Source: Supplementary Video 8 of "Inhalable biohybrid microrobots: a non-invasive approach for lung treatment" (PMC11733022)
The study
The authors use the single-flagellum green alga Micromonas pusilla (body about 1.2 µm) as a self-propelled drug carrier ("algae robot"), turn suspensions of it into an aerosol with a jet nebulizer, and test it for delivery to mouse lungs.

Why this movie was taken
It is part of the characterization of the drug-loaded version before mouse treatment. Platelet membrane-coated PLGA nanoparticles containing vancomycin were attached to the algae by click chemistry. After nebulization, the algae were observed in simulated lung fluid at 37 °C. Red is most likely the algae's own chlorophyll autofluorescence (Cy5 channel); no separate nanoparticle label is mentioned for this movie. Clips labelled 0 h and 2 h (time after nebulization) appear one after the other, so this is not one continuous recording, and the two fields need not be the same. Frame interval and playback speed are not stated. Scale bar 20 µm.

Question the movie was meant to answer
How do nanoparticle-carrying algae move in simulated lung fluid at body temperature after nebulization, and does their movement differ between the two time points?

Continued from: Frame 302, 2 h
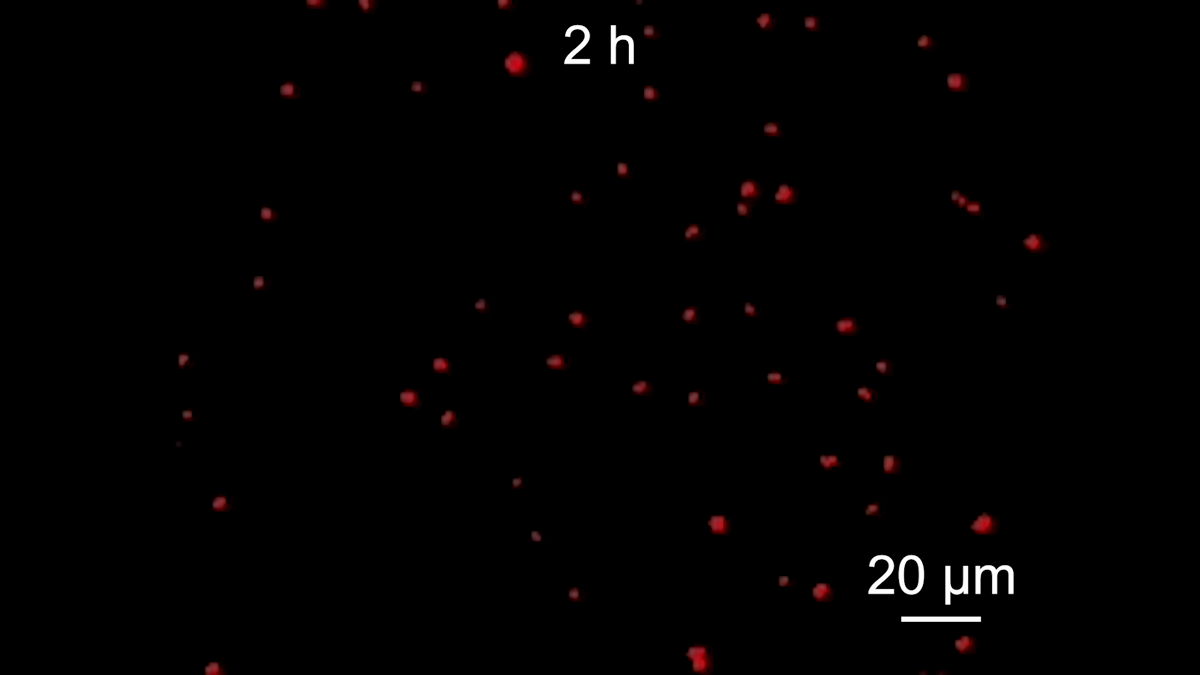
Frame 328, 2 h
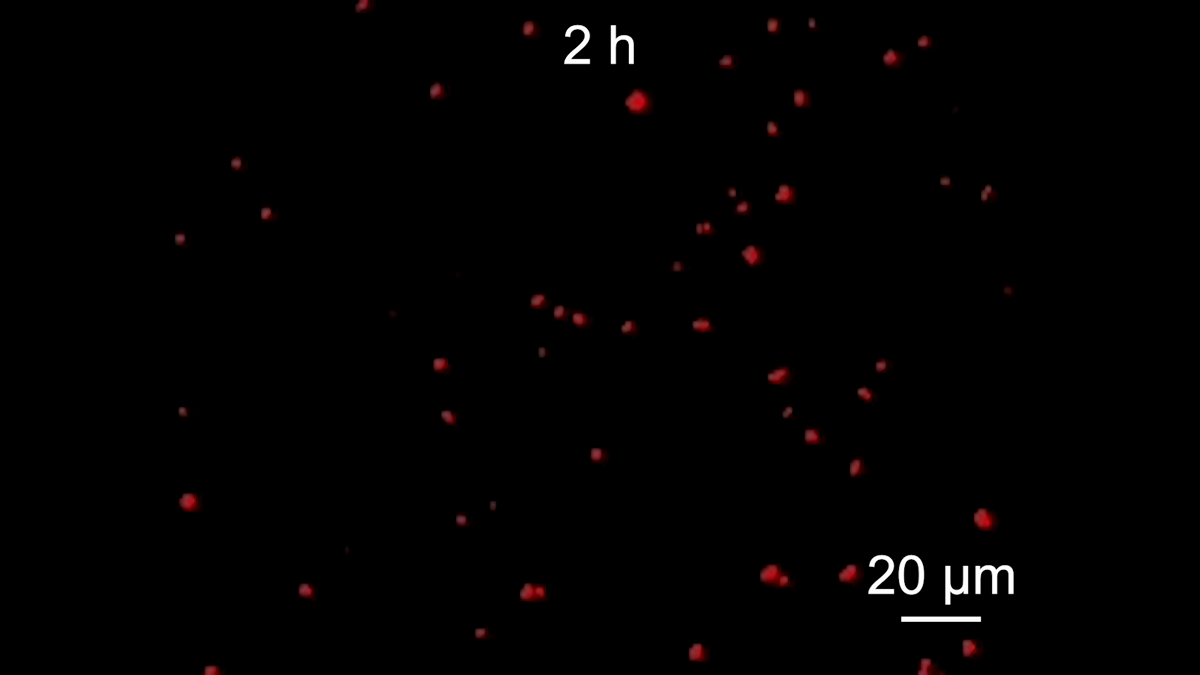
The algae keep circling clockwise, and turning looks partly uncoupled from forward speed. The brightest cell swims about 45 µm in nearly even steps while turning roughly 130°, whereas another bright cell covers only about 11 µm yet turns by a similar angle, so its arc is several times tighter. A third turns through about a half-circle over 37 µm. At the extreme, two stationary cells keep rotating clockwise in place, one more than twice in this interval, without going anywhere. A flagellum can therefore keep rotating a cell that advances poorly or not at all. Tethering would produce the extreme, and swimming closer to a wall the tight arcs, since wall drag strengthens turning; extra cargo or uneven drag could also contribute.

Stationary cells still fail to capture swimmers. One swimmer curls past such a cell within about 4 µm and ends about 12 µm beyond it. The swimmer probably involved in the encounter left open earlier departs on a 44 µm arc. Two curving cells also overlap, then separate again. Two other swimmers now overlap or nearly touch stationary neighbours, outcome open.

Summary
*Micromonas pusilla* cells, seen most likely by their own chlorophyll, each swim with one flagellum. At this size a cell cannot coast, so sustained travel reports a motor still supplied with ATP. In the 0 h clip, most algae advanced in steady steps on independent courses, passing neighbours that barely moved. Short stretches looked fairly straight, but followed for longer most cells curved clockwise in this view and many closed whole loops. The straighter runs, one about 75 µm, came mostly from cells whose focus was changing, so probably from cells swimming through depth. Cells repeatedly overlapped and then parted, so strong sticking was rare.

In the 2 h clip, the algae still held pigment and many still swam, circling with the same handedness on somewhat tighter loops. About fifteen cells stayed in place without capturing most passing swimmers, and at least two of these rotated clockwise on the spot, so their motors were running. One double spot swam as a joined pair for most of the clip. Few halos suggest a thinner layer or surface, where a chiral flagellar motor would probably produce such circling.

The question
The movie answers partly. It shows clearly that algae swim in warm lung fluid just after nebulization and two hours later, and that they circle clockwise at both times. What differs is degree: at 2 h almost no straight runs through depth, tighter circles and many more stationary cells. Whether time caused this is unclear, because the fields may differ in focus, depth or distance from a surface. Swimmers advance about 1.9 µm per shown frame at 0 h and 1.3 µm at 2 h, but the 0 h clip skips about one step in six and frame intervals are not stated, so a slowdown is only suggested. A companion movie of unloaded algae at 37 °C points the same way, its single example cells covering about 100, 79 and 49 µm in 2 s at 0, 1 and 2 h. The nanoparticles are unseen. Unloaded algae at 22 °C in another companion movie also turn mostly clockwise, so cargo and warmth do not cause the turning; how much cargo slows the cells cannot be judged here.

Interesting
1. Clockwise circling at both times. It could mean that a chiral motor turns cells beside a wall, prolonging contact but slowing spread. I am confident of the shared handedness, only moderately of the wall, though at 0 h cells that change focus turn least. In bacteria, circling reverses between a solid wall and a liquid–air surface (PMC4438609). Test: track cells in 3D at both times, near each wall and mid-fluid; handedness should reverse between opposite solid walls viewed from the same side.

2. Turning without progress. At 0 h one cell kept going round a loop only about 4 µm wide; at 2 h two cells rotated in place, one about eleven times. Tethering or close wall contact is likely, uneven cargo possible. I am confident of the rotation, not of its cause. Test: label nanoparticles and flagella and look for attachment points.

3. Stationary cells beside swimmers. They could be attached, deflagellated or short of ATP while keeping pigment. At least two are attached with a running motor, and at 0 h one ringed cell that had barely moved later swam off, so standing still is not proof of death. I am not confident that their fraction rises with time. Test: follow the same cells for two hours with flagellar, viability and ATP markers, on adhesive and non-adhesive surfaces.

